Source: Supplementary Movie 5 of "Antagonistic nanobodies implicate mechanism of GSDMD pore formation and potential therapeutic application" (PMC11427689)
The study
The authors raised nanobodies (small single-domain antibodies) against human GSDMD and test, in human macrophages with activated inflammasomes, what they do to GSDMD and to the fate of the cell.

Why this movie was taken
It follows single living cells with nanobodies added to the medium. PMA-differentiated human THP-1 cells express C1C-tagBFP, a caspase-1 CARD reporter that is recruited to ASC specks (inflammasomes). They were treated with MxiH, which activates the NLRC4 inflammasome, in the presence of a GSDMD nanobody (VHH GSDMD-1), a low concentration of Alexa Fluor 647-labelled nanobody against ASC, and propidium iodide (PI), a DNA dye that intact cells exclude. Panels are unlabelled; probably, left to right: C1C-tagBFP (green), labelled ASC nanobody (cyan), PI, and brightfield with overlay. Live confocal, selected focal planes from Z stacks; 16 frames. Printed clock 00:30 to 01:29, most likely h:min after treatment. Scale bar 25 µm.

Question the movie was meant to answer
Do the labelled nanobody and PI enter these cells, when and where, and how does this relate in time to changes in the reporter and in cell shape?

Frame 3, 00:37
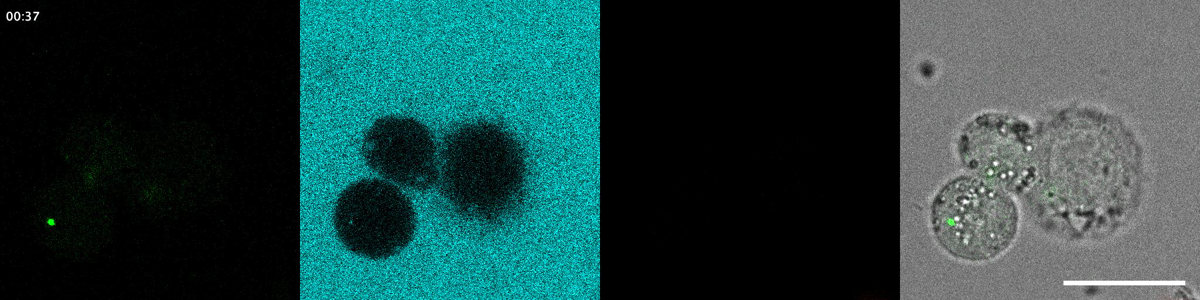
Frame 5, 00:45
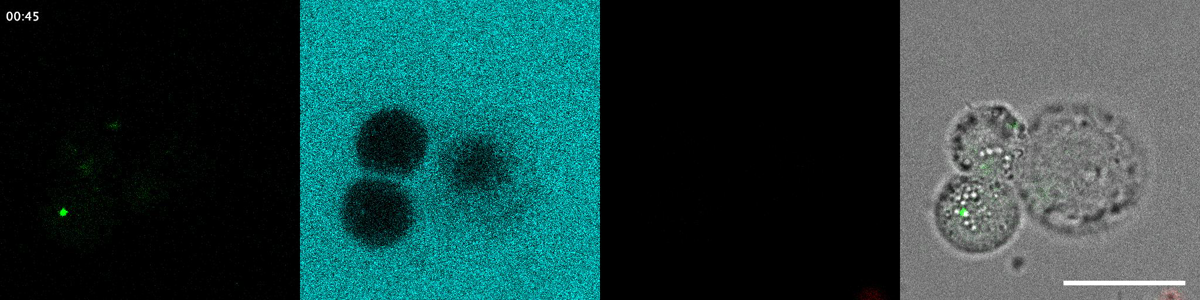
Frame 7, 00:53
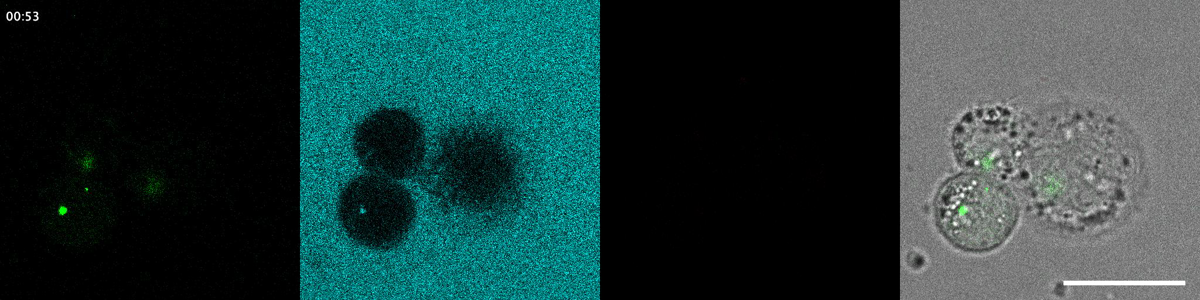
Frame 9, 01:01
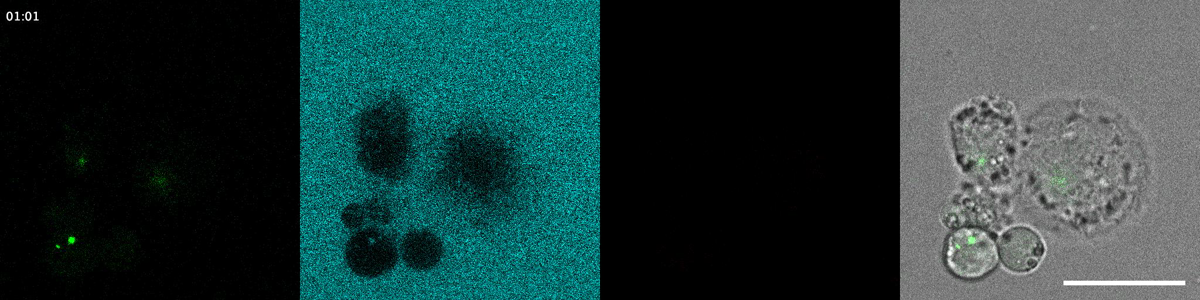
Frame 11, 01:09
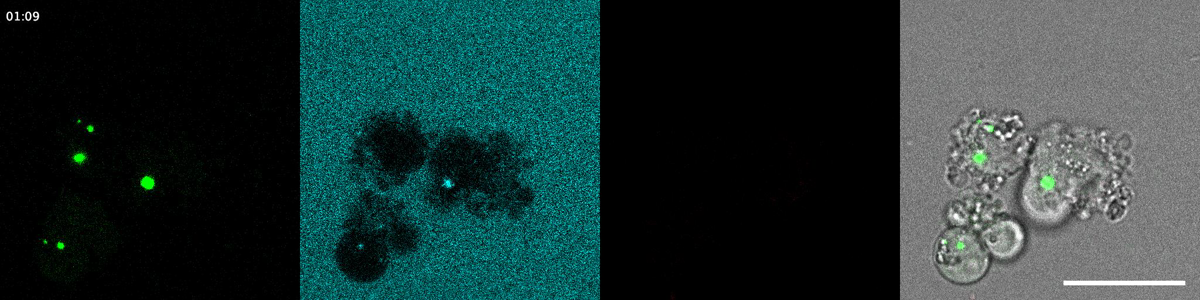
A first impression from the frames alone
ASC specks collect extracellular nanobody inside cells that still exclude it in bulk and stay PI-negative. Frames: a nanobody point sits on the lower cell's speck from 00:37, about four minutes after reporter first gathers, and strengthens while the cytosol stays dark for nearly an hour. Note 1 reports the same earlier in the large cell in Movie 4. Knowledge: GSDMD pores should pass both a small nanobody and the smaller PI, and the pore lumen is thought to favour positively charged cargo, so PI should enter at least as easily. Inference: a very small or brief permeability, invisible by PI, is revealed because ASC integrates the incoming nanobody. The speck would then act as a sensitive in-cell detector of sublytic pores that the GSDMD nanobody has restricted.

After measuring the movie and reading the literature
Inflammasome speck reveals slight nanobody leak-in (already published)
In 3 of 4 inflammasome-bearing cells measured, a labelled nanobody from the medium gathered on the inflammasome while the rest of the cell stayed dark to it and to a DNA dye, which is the sensitive leak assay the authors designed and already report.

What the movie cannot test comes first. There is no GSDMD knockout, no non-binding labelled nanobody and no unlabelled control among the movies, so the route of entry is inferred. The supplementary figures that show this experiment could not be opened.

When inflammasomes activate, GSDMD pores normally open the macrophage to its surroundings. Here a GSDMD-blocking nanobody restrains those pores, and a trace of labelled anti-ASC nanobody in the medium reports what still gets in.

The observation holds in 3 of 4 measured speck-bearing cells, from two independent fields. In the lower cell the caspase-1 reporter gathers at 00:33 without nanobody. At 00:37 a nanobody point appears on the speck, far above a position null, and persists in every later frame. Normalised to the medium it grows from 6.7 to 36.8 by 01:17, with dips when focus changes. The surrounding cytosol stays near its earlier level and blebbing begins only at 00:57. The large cell in Movie 4, another plane of this field, is weak and inconsistent until 00:45 and clear from 00:49, before it fragments. The Movie 3 cell is labelled from its first frame while its bulk stays dark. In Movie 6, with a control nanobody, the one tracked cell shows a speck point together with bulk entry and PI, then floods.

Some measurements cut against a simple account. The middle cell's equally bright speck is mostly unlabelled but has a weak signal at 00:57-01:05. Focus matters greatly: at 01:05 the large cell's speck is bright with nanobody in one plane and blank in the other. PI shows no stained nucleus, but a faint late rise in the lower cell reaches a level near the control cell's first leak.

Bright reporter without nanobody, seen repeatedly, argues against bleed-through. Endocytosis is a weaker rival; vesicle-like patches exist. The best explanation is entry through early GSDMD pores with ASC concentrating the cargo. It rests on published tests: caspase-1 inhibition abolishes enrichment in the source text, and GSDMD deletion blocks entry of labelled anti-ASC nanobody in PMC9174887.

The reader's idea is the authors' own design: they made the reagent 'to sensitively detect uptake of minute amounts' and cite this movie. They also explain the missing PI: their confocal setting did not detect sublytic dye uptake, whereas wide-field SYTOX Green showed modest entry. It therefore says nothing about pore charge selectivity.

What remains, slow growth in one cell and a difference in another, is insecure. The finding is real, reasonably interpreted and already published.

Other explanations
(1) Bleed-through or autofluorescence, about 1%: C1C is bright without nanobody in the lower cell at 00:33, in the Movie 6 cell at 00:41-00:45, in the middle cell in 10 of 13 frames, and in the large cell at 01:05 in the Movie 5 plane. Against dismissing it fully: the middle cell has a weak signal in 3 frames and no unlabelled control was available.
(2) Endocytosed nanobody next to the speck, about 6%: cyan vesicle-like patches are present in the large cell, and its early weak signal could be such a patch. Against: the point tracks C1C within 1-2 px in the lower cell; the text reports only minute endocytosis and caspase-1 dependence.
(3) General membrane damage or blebbing leak, about 4%: the lower cell's signal starts 20 min before its blebbing at 00:57. It may add to late signals in fragmented cells.
(4) Pores pass nanobody but exclude PI by charge or selectivity, about 1% as the main cause: no test here; the insensitive PI setting suffices.

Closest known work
PMC11427689 (source, opened): same assay, same movie, same interpretation; nothing central is left as new. PMC9174887 (opened at passages), nearest independent paper: VHH ASC-AF647 in the medium enters nigericin-activated THP-1 cells and stains ASC-GFP specks; prevented by VX-765; entry and PI staining both prevented by GSDMD deletion. Differs: no GSDMD nanobody, and no restricted sublytic entry in the passages read. PMC10692205 (opened by keyword): GSDMD nanobodies block pores; no speck detector found in the passages returned. Abstract openings only: PMC8748731 (pores open and close); PMC12501301 (reversible GSDMD pores, ALIX repair). Left over: only the uneven growth and cell-to-cell difference, neither secure.

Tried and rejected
Noise: rejected for 3 cells by position nulls. Middle cell as a clean negative, as I first held: withdrawn, weak signal in 3 of 13 frames. Movie 4 as an independent repeat: rejected. Flat PI: narrowed to no stained nucleus, with a faint late rise. Display rescaling: the medium dims while the normalised speck signal rises. Accumulation rate and pore duration: not claimed, focal planes change. PI charge argument: not supported, detection limit suffices.

